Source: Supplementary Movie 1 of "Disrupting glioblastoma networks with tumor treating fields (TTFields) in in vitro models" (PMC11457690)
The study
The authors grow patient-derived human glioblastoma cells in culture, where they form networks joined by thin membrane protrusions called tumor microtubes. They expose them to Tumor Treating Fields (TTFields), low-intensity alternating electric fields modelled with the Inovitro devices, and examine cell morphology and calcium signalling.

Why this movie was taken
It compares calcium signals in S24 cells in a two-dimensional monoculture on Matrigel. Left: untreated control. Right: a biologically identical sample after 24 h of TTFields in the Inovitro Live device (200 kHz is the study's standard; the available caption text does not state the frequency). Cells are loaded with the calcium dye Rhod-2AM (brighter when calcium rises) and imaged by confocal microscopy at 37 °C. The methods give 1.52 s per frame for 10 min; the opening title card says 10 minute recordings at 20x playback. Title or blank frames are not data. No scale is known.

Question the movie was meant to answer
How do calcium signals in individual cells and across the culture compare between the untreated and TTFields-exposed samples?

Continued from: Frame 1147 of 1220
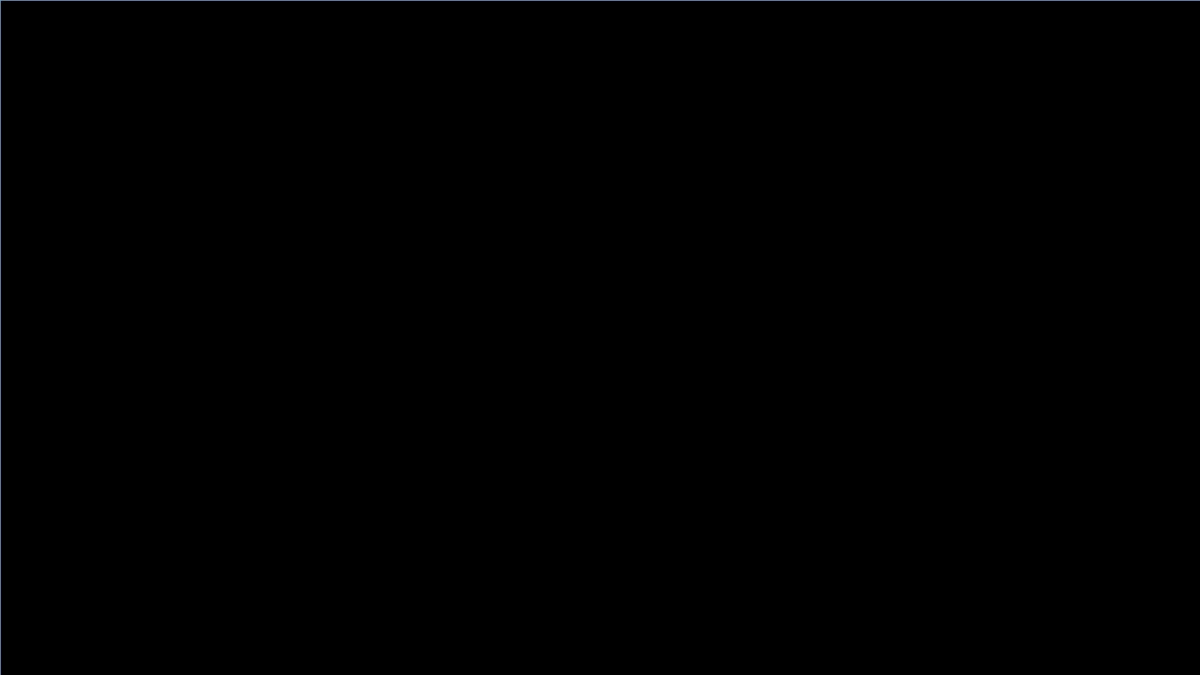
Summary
S24 glioblastoma cells raise calcium by store release or entry and lower it with pumps; microtubes and gap junctions may pass rises between neighbours. The ten minutes of data span frames 169 to about 1093, or 0.65 s per movie frame; the last image is then held until frame 1144, and the blank end says nothing about the cells. Untreated cells fired throughout. By 1.5 min (frame 307) a third had peaked, and by 4.4 min (frame 571) 140 of 345 had peaked at least twice. Most rises were brief, near 9 s, but one large cell repeated half-minute plateaus. Local groups fired together three times: at one margin at 2.2 min (frame 376), across a lower patch of about 45 cells near 5.2 min (frames 625 to 665), and in a burst of about a dozen cells at the upper margin at 6.1 min (frame 733). Cells exposed to TTFields for 24 h kept some processes and often had ring-like dye. They fired less, but many fired again, and the firing continued to the end.

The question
The movie shows a clear difference in these fields. At the level of individual cells, 77% of untreated cells (265 of 345) rose at least a fifth above baseline, at 0.36 rises per cell per minute, against 42% (119 of 284) at 0.11 after TTFields. Cells peaking three times or more numbered 182 and 52. Across the culture, only the untreated sample showed group bursts (frames 376, 646, 733). Outside these events, firing together beyond chance was confined to touching cells, where overlapping light could contribute. Neither sample had a culture-wide wave. With a third of the firing, the treated sample offers little power to detect coordination. One field per condition and no pre-treatment recording leave reproducibility open, and the cause is not identified. In other glioblastoma lines TTFields activate Cav1.2 calcium channels (PMC6356873), so quieter firing after 24 h is not simply less channel opening.

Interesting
First, treated cells that still oscillate do so more slowly, not erratically. The median interval is about 130 s against 74 s, and the half-height duration 13 s against 9 s; cells with five or more peaks are at least as regular as controls. Slower store refilling or weaker entry could do this. Confidence is good for the interval and moderate for the duration, because timing is sampled every 2 s. Store-refilling assays and KCa3.1 or Orai block would test it.

Second, the two sharpest group events arose within seconds in the crowded margins of the untreated culture. ATP from a damaged cell or strong gap-junction coupling could cause them. Confidence that they happened is high; the order of spread is unresolved. Apyrase, a gap-junction blocker and faster imaging would separate the two.

Third, the paper's other two-dimensional movie, of BG5 cells, shows the same contrast more strongly: 88% of untreated and 21% of treated cells fired by the same count. Its treated cells mostly lack the ring-like dye, so the quiet does not require that pattern. Confidence is moderate, with one field each. Viability staining and a genetically encoded cytosolic sensor would show whether dye location or cell health matters.

